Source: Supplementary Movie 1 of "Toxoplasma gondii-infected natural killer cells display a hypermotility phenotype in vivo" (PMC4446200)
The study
The authors infect mice by mouth with T. gondii cysts and use two-photon microscopy to study the migration of NK cells that contain parasites and of uninfected bystander NK cells.

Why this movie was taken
It shows NK cells in an explanted mesenteric lymph node, perfused with warmed oxygenated medium, 4 days after oral infection. The mouse is Ncr1 GFP/+, so NK cells are green; the parasites are type II Prugniaud expressing tdTomato (red). White tracks are uninfected NK cells; the red track is a parasitized NK cell. The first frame shows fluorescence in a 3D box; the last shows only tracks and spheres marking cells. Scale bar 20 µm. The printed clock reads 0:00:00 at first and 0:00:38 at the end, but this may count time points rather than real seconds, and the sequence may be replayed with different overlays. The frame interval is not stated.

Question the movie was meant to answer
How does the movement of an NK cell containing parasites compare with that of uninfected NK cells in the same tissue?

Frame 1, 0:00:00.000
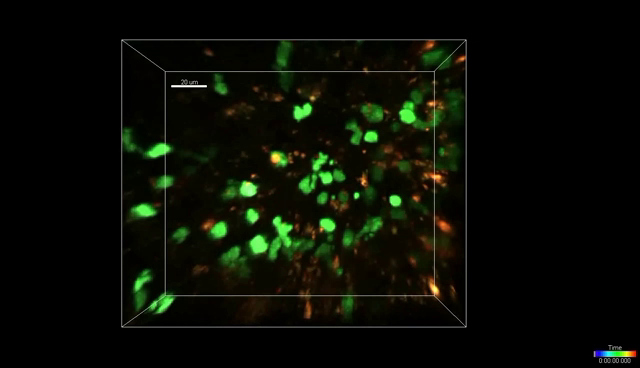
Natural killer (NK) cells are responding in a mesenteric lymph node, which drains the gut where *Toxoplasma* entered four days earlier. GFP from the Ncr1 locus, which encodes the receptor NKp46, marks them; a few other innate lymphoid cells can also express it. In other work, NK cells crawl through lymph nodes by amoeboid, actin-driven movement, and during this infection they secrete IFN-γ, which helps host cells restrict the parasite. *Toxoplasma* can also invade immune cells and live inside a vacuole. Infected dendritic cells often become hypermotile and may carry parasites to new tissues, so the experiment asks whether parasites also change NK cell movement.

Here many NK cells are present, some rounded and others elongated or lobed, which suggests active crawling, though a still frame cannot prove it. One NK cell, left of the central cluster, holds a compact tdTomato-positive body about 5 µm across at one side, a size fitting one or a few parasites in a vacuole. It is the clearest candidate for the parasitized cell, although a parasite pressed against its surface could look similar. A brighter NK cell nearby has only a small overlapping spot. The scattered tdTomato-channel specks probably mix parasites, debris and autofluorescent cells. Most NK cells look parasite-free, providing bystanders in the same tissue.

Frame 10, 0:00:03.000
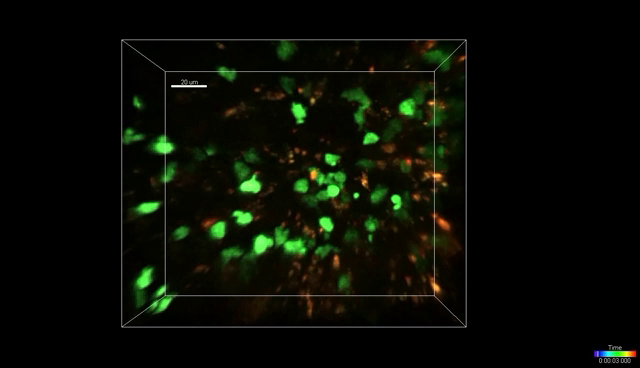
The candidate parasitized NK cell is crawling toward the central NK cluster and has reached its edge, about 24 µm in projection from its start. Its tdTomato body travels with the GFP-positive cell, which supports a parasite inside or firmly attached rather than a chance overlap. The cell stretches along its path with the body mostly toward the rear, as expected if actin-driven protrusion leads and bulky cargo trails. At the cluster its GFP is hard to separate from its neighbours'.

Many bright bystanders extend and retract lobes but shift only a few micrometres; some dimmer ones move farther. They are therefore active, but mostly not making comparable progress. Many tdTomato-channel specks stay in place, so tissue drift cannot explain the migration. One infected cell over a short interval cannot show that infection causes the difference.

The clock must count time points: 24 µm in three real seconds is far too fast for a crawling lymphocyte.

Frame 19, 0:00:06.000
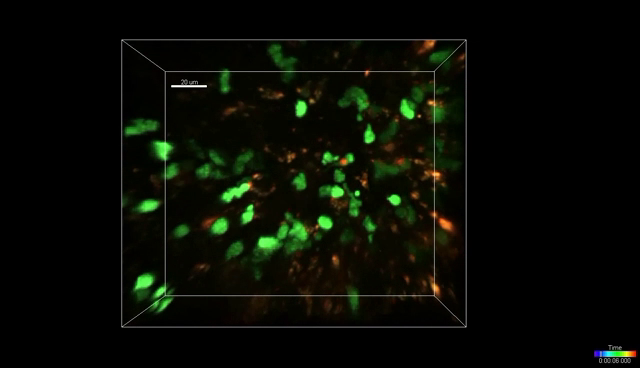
The candidate parasitized NK cell keeps migrating instead of settling in the cluster. Its tdTomato-positive body advances roughly 6–7 µm at each of three time points, about 19 µm in projection. It swings about 50° as it meets a GFP-positive neighbour, slips past, then partly straightens, so it steers without losing speed. An elongated GFP-positive lobe precedes the body at first, and by the end GFP lies on both sides of it. The leading portion is probably the carrier and the trailing one the neighbour it passed, which fits parasite cargo at the rear of a polarized cell. This steady advance suggests that the cargo does not block the actin protrusion and rear contraction thought to drive crawling.

Several bright bystanders mainly round up or change shape within a few micrometres, while some dimmer ones elongate and relocate, so bystanders are not uniformly slow. The bright NK cell to the left stretches away from a tdTomato spot at its trailing tip; this could be a second parasite, or a speck it merely touches.

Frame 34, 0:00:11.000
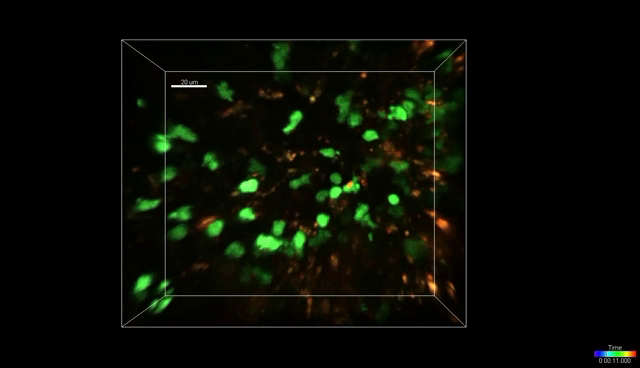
The candidate parasitized NK cell turns and keeps crawling. Its tdTomato-positive body slows, moving only about 2 µm in one time point, then resumes at roughly 4–6 µm per time point, nearly perpendicular to its earlier course. Net displacement is about 14 µm over five time points, less than it made in the previous three. This probably reflects repolarization: the old actin-rich front weakens and a new one forms, guided by neighbouring cells, stromal fibres or chemokines. The GFP-positive neighbour stays behind while the body repeatedly overlaps the advancing GFP-positive cell, supporting the earlier choice of the leading portion as carrier, though not proving the parasite is internal.

One rounded bystander elongates and moves about 9 µm, so sustained crawling does not require visible parasites; other bright bystanders still hardly move. The bright NK cell to the left contracts back over its tdTomato spot, which shifts little and is no longer distinct, leaving its infection status uncertain.

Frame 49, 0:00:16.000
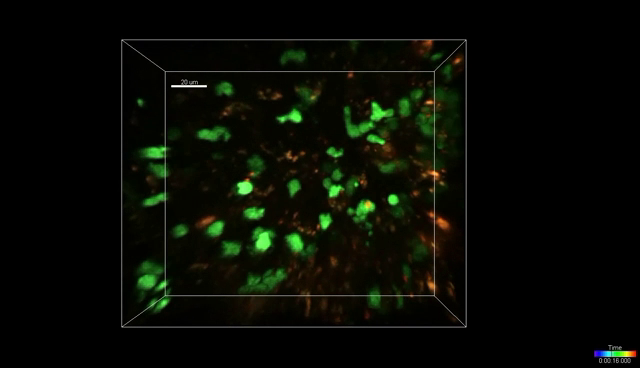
The candidate parasitized NK cell appears to keep crawling, but less directly. Its tdTomato-positive body first carries on a few micrometres until it presses against a bright NK neighbour, then turns through roughly a right angle and makes its largest step away, about 7–8 µm, before slowing to 3–4 µm per time point. It ends about 16 µm from its start, within a GFP-positive group that was partly there already. It probably steers around neighbours while repeatedly repolarizing. A small, round GFP-positive fragment that had seemed part of the carrier hardly moves as the body leaves, so some GFP I assigned to the carrier belonged to something else, and the carrier's outline remains uncertain.

Bystanders can match this progress: a dimmer, lobed NK cell migrates steadily about 17 µm, changing shape as it goes, while a round one near the candidate barely moves. The bright NK cell to the left extends and withdraws protrusions almost in place. The nearby tdTomato spot ends outside it, beside a dimmer NK cell, which weakens the case that the bright cell is infected.

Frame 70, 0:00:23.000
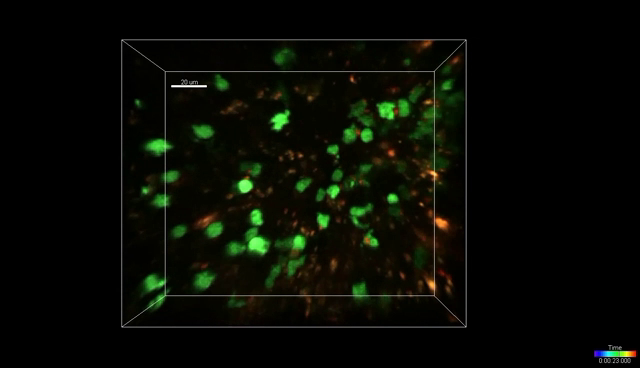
The candidate parasitized NK cell breaks away from the GFP-positive group and makes its longest net advance since it first reached the cluster, about 20 µm in projection. It moves in bursts: an early step of about 8 µm, smaller steps, then a near stop. Its tdTomato-positive body stays within or against the moving GFP-positive cell as neighbours fall behind, which strengthens the case for a real carrier, though not proof of an internal parasite. GFP mostly extends ahead of the body mid-journey, as expected of a polarized cell with cargo toward its rear. At the pause the cell is compact with the body at one side, perhaps between rounds of polarization.

Bystanders still vary widely. The bright NK cell to the left rounds up in place, while a dimmer cell near the tissue volume's edge probably travels 20 µm or more, so this cell is not uniquely fast. New tdTomato signals appear between NK cells elsewhere; these may be parasites or infected cells entering view, but contact alone does not show infection or killing.

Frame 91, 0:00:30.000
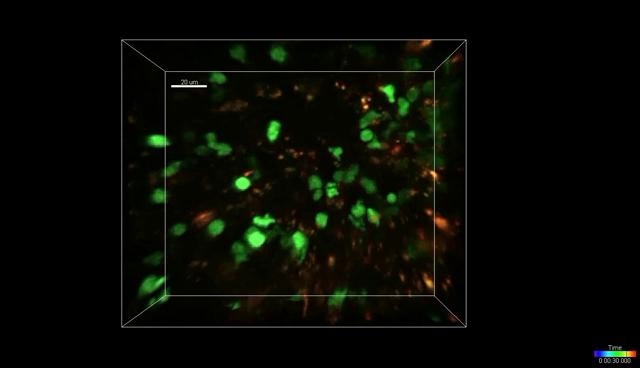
The candidate parasitized NK cell mostly pauses, then starts crawling again. For about five time points its tdTomato-positive body stays within roughly 4 µm while the GFP-positive cell keeps changing shape around it, so the motor stays active without a stable front. The cell then rounds up with GFP surrounding the body, the best evidence so far that the parasite is internal, although projection could mimic this. It next elongates and moves about 10 µm in the last two time points, probably because one actin-rich front has won out.

Bystanders overlap this behaviour. The bright NK cell to the left stretches and rounds up almost in place, with the tdTomato signal staying outside it, while a dimmer cell at the lower edge travels about 13 µm. Elsewhere, two NK cells close around a tdTomato-channel signal that later no longer lies between them; this could be contact with an infected cell, but does not show killing.

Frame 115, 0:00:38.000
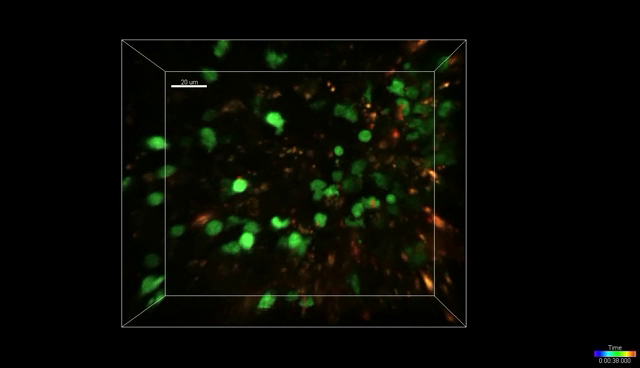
The candidate parasitized NK cell stays highly motile but gains little ground among neighbouring NK cells. Its tdTomato-positive body travels 40–50 µm in projection yet ends only about 8 µm from its start. It first moves about 8 µm into a round GFP-positive neighbour and works around it, then covers about 13 µm over the last two time points. Midway, at time point 33, the body lies for one time point on the neighbour's near side while a GFP-positive lobe points out beyond the far side; it then reappears in that lobe, about 9 µm away. The cell may have stretched across the neighbour with its cargo left at the rear, or briefly doubled back; projection cannot tell. Speed and net displacement have separated, probably because the crawling motor keeps running while the front repolarizes against cell contacts or local cues. At the end GFP again surrounds the body, consistent with an internal parasite.

Most bystanders near it are slower: two round NK cells hardly move, and the bright cell to the left stretches and rounds up almost in place beside its external tdTomato spot. Another elongates, contracts and advances about 10 µm, and one dim cell travels about 21 µm before turning back. The candidate is thus among the more persistently mobile cells here, but a single cell cannot show that infection causes this.

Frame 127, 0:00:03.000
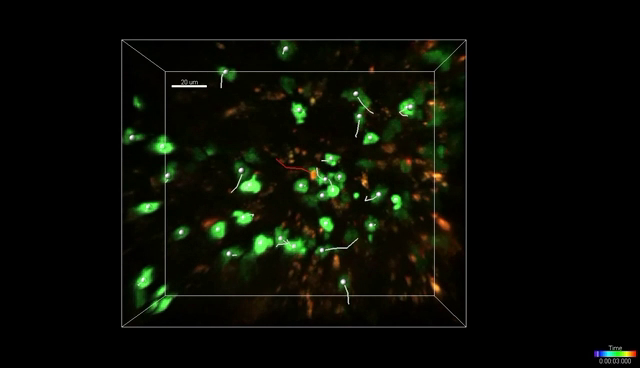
The movie has restarted, so this is the same early migration with the authors' tracks added, not a new behaviour. The red track ends on the tdTomato-positive body I had been following, so the authors also score this cell as parasitized. It records an almost straight run of about 23 µm, with steps of roughly 7–9 µm, and path length is barely longer than net displacement. The cell probably kept one stable actin-rich front here, before the repeated turns that come later.

Uninfected NK cells span a wide range. Many bright ones carry a sphere but little or no visible track, so they change shape without travelling, while several dimmer ones cover about 9–15 µm. Another dimmer bystander below the cluster covers about 22 µm with one bend, so my early remark that bystanders mostly lagged needs this exception: infection is not required for such speed. Dimness could reflect depth, lower Ncr1 expression or a different cell state; the tracks cannot say which.

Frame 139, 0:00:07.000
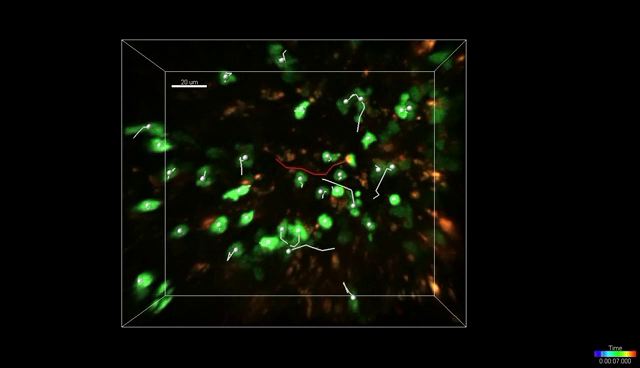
The parasitized NK cell steers around the central cluster without losing speed: it bends roughly 45° as it reaches a neighbour, then partly straightens, covering about 22 µm net at some 6–7 µm per time point before a shorter last step of about 4 µm. Gradual turning with little slowing suggests one actin-rich front being steered rather than rebuilt. The neighbour left behind carries its own uninfected marker, confirming that the leading GFP-positive lobe belongs to the carrier; tdTomato trails it, then overlaps its GFP.

Two bystanders nearly match this: one leaving the cluster moves about 22 µm around a sharp bend, and the one below it about 19 µm. Another's 15 µm jump in one time point could be a linking error. Many bright bystanders still reshape almost in place. White tracks show only the last few time points while the red one shows a longer history, so compare displacement over equal intervals, not visible track length.

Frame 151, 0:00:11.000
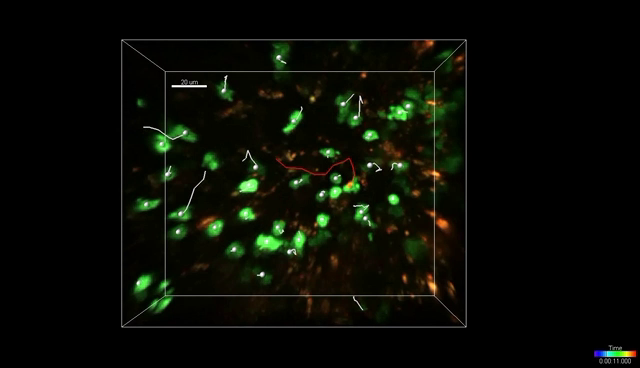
The parasitized NK cell repolarizes and sets off on a new heading. It first nearly stalls, with the tdTomato-positive body moving only 1–2 µm while GFP swings from the old leading side to the side it will travel next. The body then follows at about 4–7 µm per time point, some 15 µm net at a steep angle to its former path. GFP shifting before the body advances supports my earlier guess that a new actin-rich front forms first and pulls the cargo behind it.

Uninfected cells can outrun it here. One dim bystander covers about 24 µm on a nearly straight path, and another near the edge about 21 µm, while the two that recently kept pace now reverse or stall. Fast runs broken by pauses therefore look like general NK cell behaviour, not an effect unique to infection. One bright bystander elongates and moves about 8 µm, but most stay nearly in place. The bright NK cell by the tdTomato spot carries an uninfected track, so the authors also treat that spot as external.

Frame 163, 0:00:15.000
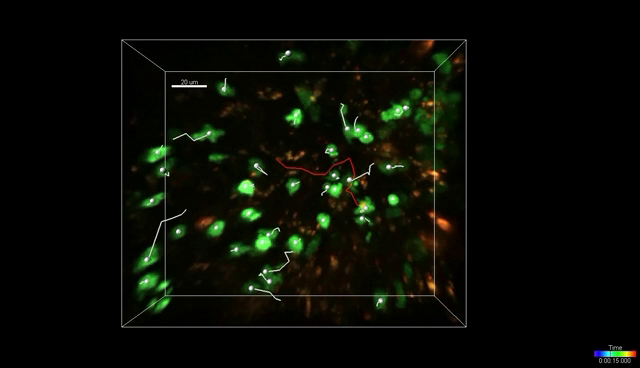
The parasitized NK cell turns again, staying mobile but progressing less directly. Its tdTomato-positive body takes two 4 µm steps at a sharp angle to each other, then one of about 7 µm away from the cluster, then slows to about 3 µm: roughly 18 µm of path for 13–14 µm net. The motor probably keeps running while a new front is chosen among crowded neighbours. It stops against an NK cell that already carries an uninfected marker, so the GFP around the body there comes partly from that neighbour.

Bystanders again match or exceed it. One dim cell covers about 32 µm; its largest step, about 14 µm, follows a GFP-positive lobe appearing ahead, which favours real crawling, though perspective or linking could inflate it. Another zigzags about 18 µm, and a third crosses the infected cell's earlier path. Most bright cells only reshape. Over this interval, then, parasite cargo neither stops migration nor makes its carrier the fastest cell.

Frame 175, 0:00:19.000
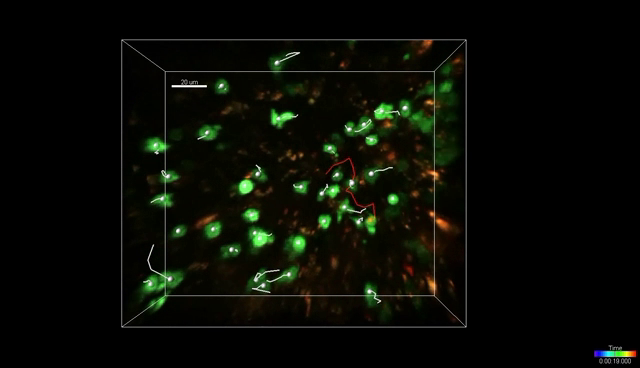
The parasitized NK cell disengages from the neighbour it had stopped against, then repolarizes and turns. Its tdTomato-positive body first creeps 3–4 µm per time point, then jumps about 8 µm at a sharp angle and slows to about 3 µm: roughly 17 µm of path for only 10 µm net. Before the jump, GFP extends from the body toward the side it will travel next and stays ahead of it afterwards. This again fits a new actin-rich front forming first and pulling the rear-lying cargo along.

The uninfected neighbour moves the opposite way, about 12 µm, so the contact was brief and the body stays with its own GFP-positive cell, which is now easier to outline.

Bystanders overlap this range: a dim cell near the edge reverses and covers about 17 µm net, another at the bottom about 12 µm, and one bright cell elongates and advances about 10 µm. The bright NK cell by the tdTomato spot only rounds up in place. Turning, pausing and bursting are therefore shared behaviours here.

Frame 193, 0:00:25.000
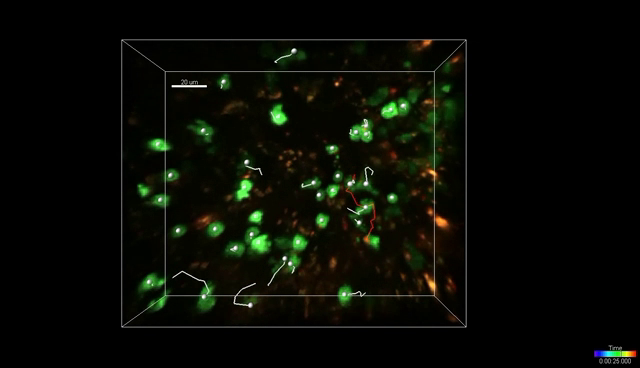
The parasitized NK cell makes one more short burst, then stops travelling while its surface stays active. Its tdTomato-positive body moves about 4–5 µm, hesitates, jumps about 8 µm along the GFP lobe that already pointed that way, then stays within roughly 2 µm for the last three time points, for about 11 µm net. During this stop GFP spreads to both sides of the body, then lies mostly on one flank. The cell is probably losing its old actin-rich front and testing a new one; the lopsided GFP may foretell its next heading.

Uninfected cells travel as far or farther: one near the lower edge covers about 22 µm, and another reverses and moves about 19 µm to end beside a third NK cell. The neighbour that had left the infected cell turns back about 12 µm, so reversals need no parasite. Most bright cells stay in place. Elsewhere, two uninfected NK cells flank a tdTomato signal for several time points, then press together, possibly contacting an infected cell, but no killing is shown.

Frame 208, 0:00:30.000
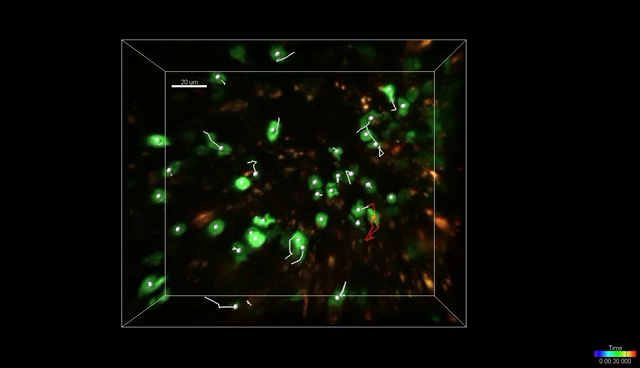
The parasitized NK cell repolarizes during its stop, then reverses. Its tdTomato-positive body first shifts about 4 µm into the GFP-rich flank, then moves partly back as the cell rounds up with GFP around the body. It next advances roughly 5–7 µm at each of the last two time points, close to its earlier path, ending about 13 µm away with GFP extended ahead. The lopsided GFP I noted therefore predicted only a brief shift, not the lasting heading; probably that front failed and another took over. The returning cell nears an uninfected neighbour, so their GFP borders are hard to separate.

Bystanders cover similar distances: one dim cell at the lower edge travels about 18 µm, another about 14 µm, and a bright one elongates and moves about 8 µm. The NK cells pressed near a tdTomato signal spread apart, so that contact was transient, with no killing shown.

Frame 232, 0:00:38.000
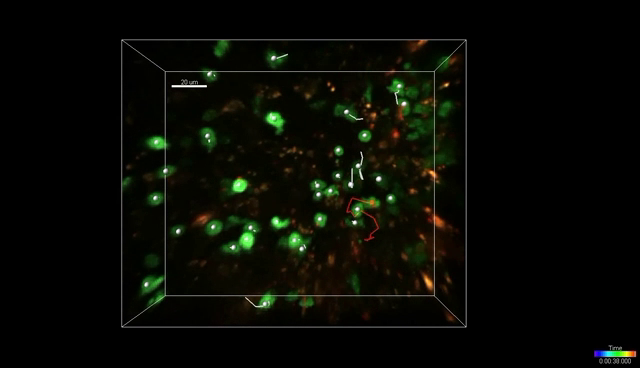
The parasitized NK cell keeps its crawling motor running but spends it around a single uninfected neighbour, whose marker barely moves. The tdTomato-positive body steps about 8 µm into this neighbour; the authors' track then rounds its far side at roughly 3–6 µm per time point and heads back beyond it, covering 12–13 µm in the last two. That makes about 40 µm of path for 8–9 µm net. At time point 33 the track lies in a GFP-positive lobe on the far side while the tdTomato body is about 8 µm behind it, across the neighbour, and catches up one time point later. The cell may therefore have stretched over or under the neighbour with its cargo trailing, though a brief switch by the body cannot be excluded. The final sharp turn comes as a second uninfected cell closes to within a cell's width, and GFP already lies on the side taken next. Crowding or surface contact probably steers the front, though projection hides depth and a chemokine cue is possible.

Bystanders can cover ground as well: one dim cell travels about 21 µm, then reverses about 7 µm, and another at the lower edge covers 17 µm net. The infected cell thus has an unusually long path here, but not superior displacement; most bright bystanders still reshape locally.

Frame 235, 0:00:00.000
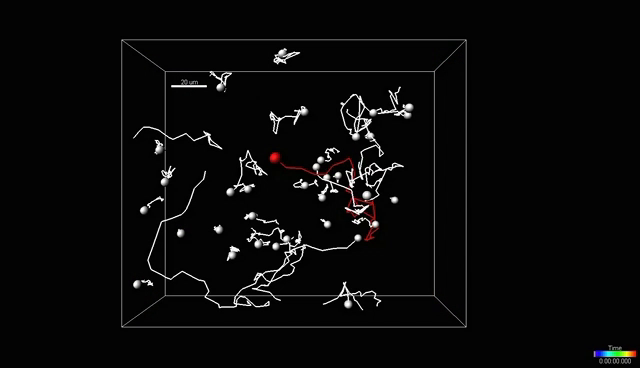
The parasitized NK cell's full path shows a lymphocyte that stays mobile while carrying tdTomato-positive cargo: a fairly direct run through the central cluster, then sharp turns and loops. Spheres are back at the first time point while complete tracks are drawn, so this summarizes the same recording. The cell ends about 60 µm from its start after a far longer path, probably because its actin-rich front held steady early and repolarized repeatedly later.

Uninfected NK cells span both extremes. Many tracks are knots only 5–10 µm wide, yet one along the edge runs well over 100 µm, with roughly 80 µm net, and another bystander leaves the cluster along nearly the same route as the infected cell. The infected cell is thus more mobile than many neighbours but within the uninfected range.

Parasite carriage does not abolish migration here; one carrier cannot show whether it alters it. Projection and tangled tracks make distances approximate, and the unstated interval precludes true speeds.

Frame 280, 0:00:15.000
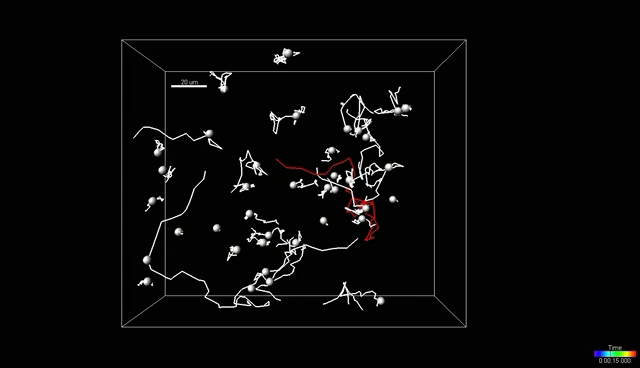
The complete tracks replay the same migration, and now show when the parasitized NK cell gains ground. It travels about 84 µm along its path and is already some 57 µm from its start, close to the final distance I estimated earlier. Most of its net progress therefore comes in these first 15 of 38 time points, and the tangled path ahead adds mainly local turning. It averages about 7 µm per time point over the first seven, then slows to roughly 4–5 µm as it bends sharply, probably because one stable actin-rich front gives way to repeated repolarization among neighbours.

Uninfected cells show that this speed and persistence need no parasite. One bystander covers about 40 µm in the first seven time points, equal to the infected cell, and another along the edge gains about 55 µm in the last eight, against about 28 µm for the carrier. Others stay within a few micrometres. Parasite cargo thus leaves the crawling machinery working, but the markers cannot reveal what steers either group.

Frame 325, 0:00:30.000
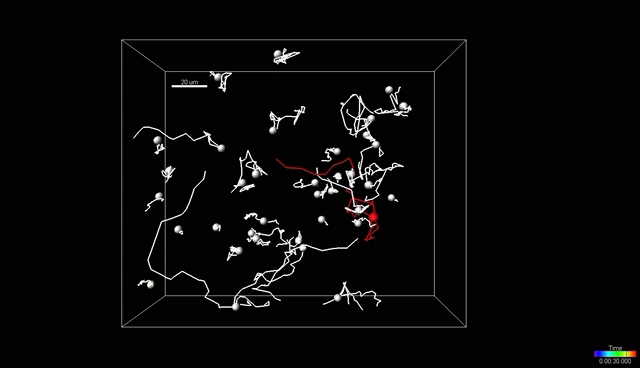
The parasitized NK cell now spends its motility on an out-and-back excursion. It heads away from two uninfected neighbours, one nearly stationary and one that moves off the other way and later returns, and covers about 25 µm in the first seven time points. It hovers within a few micrometres at the far turn until about time point 27, then retraces some 12 µm toward the same group. That is about 50 µm of path for only about 9 µm net, supporting my expectation of mainly local turning. The crawling motor probably still works, while the actin-rich front is lost at the stop and rebuilt facing back, as the GFP suggested earlier. Why it returns is unknown; a chemokine source or the stromal path it came by are possibilities.

The uninfected cell along the edge rounds a bend and then keeps going, gaining about 57 µm. A bystander at the bottom gains about 25 µm, nearly all of it by time point 25, and many others stay confined to small knots. Persistence therefore varies widely among uninfected cells too, so this poor net progress cannot be assigned to the parasite.

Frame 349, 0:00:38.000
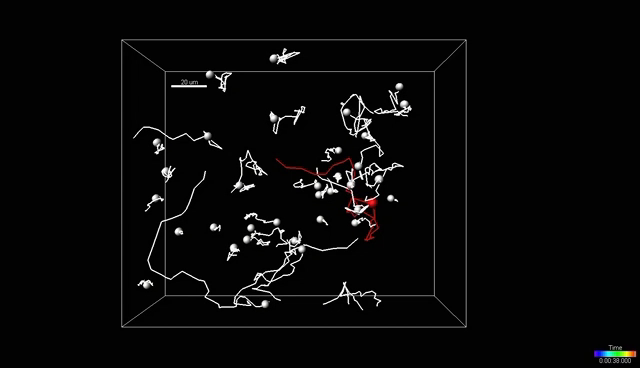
The parasitized NK cell ends its recorded path in a tight loop around one nearly stationary NK cell, crossing to its far side, rounding it and cutting back. About 40 µm of path yields only 8 µm net, leaving the cell some 61 µm from its origin. The loop's shape is less certain than its length, because the tdTomato body lay off this track at time point 33. The actomyosin motor has evidently not stalled; probably the front keeps being redirected by crowded neighbours or local cues.

The uninfected edge cell now also loses its long persistence: it gains about 17 µm and slows late on, after 57 µm in the previous stretch. This weakens the contrast I drew, because a parasite-free cell switches modes too. Another bystander sweeps about 15 µm across its own looped track, while the bottom one loses its marker after time point 32, perhaps by leaving the volume.

Overall, the infected cell sums to roughly 175 µm of path, a median step of about 4.4 µm per time point against about 1.2 µm for 33 well-tracked bystanders. Only the edge cell, at nearly 6 µm, is clearly faster. That fits heightened motility, but one carrier cannot separate infection's effect from a cell that was already active.

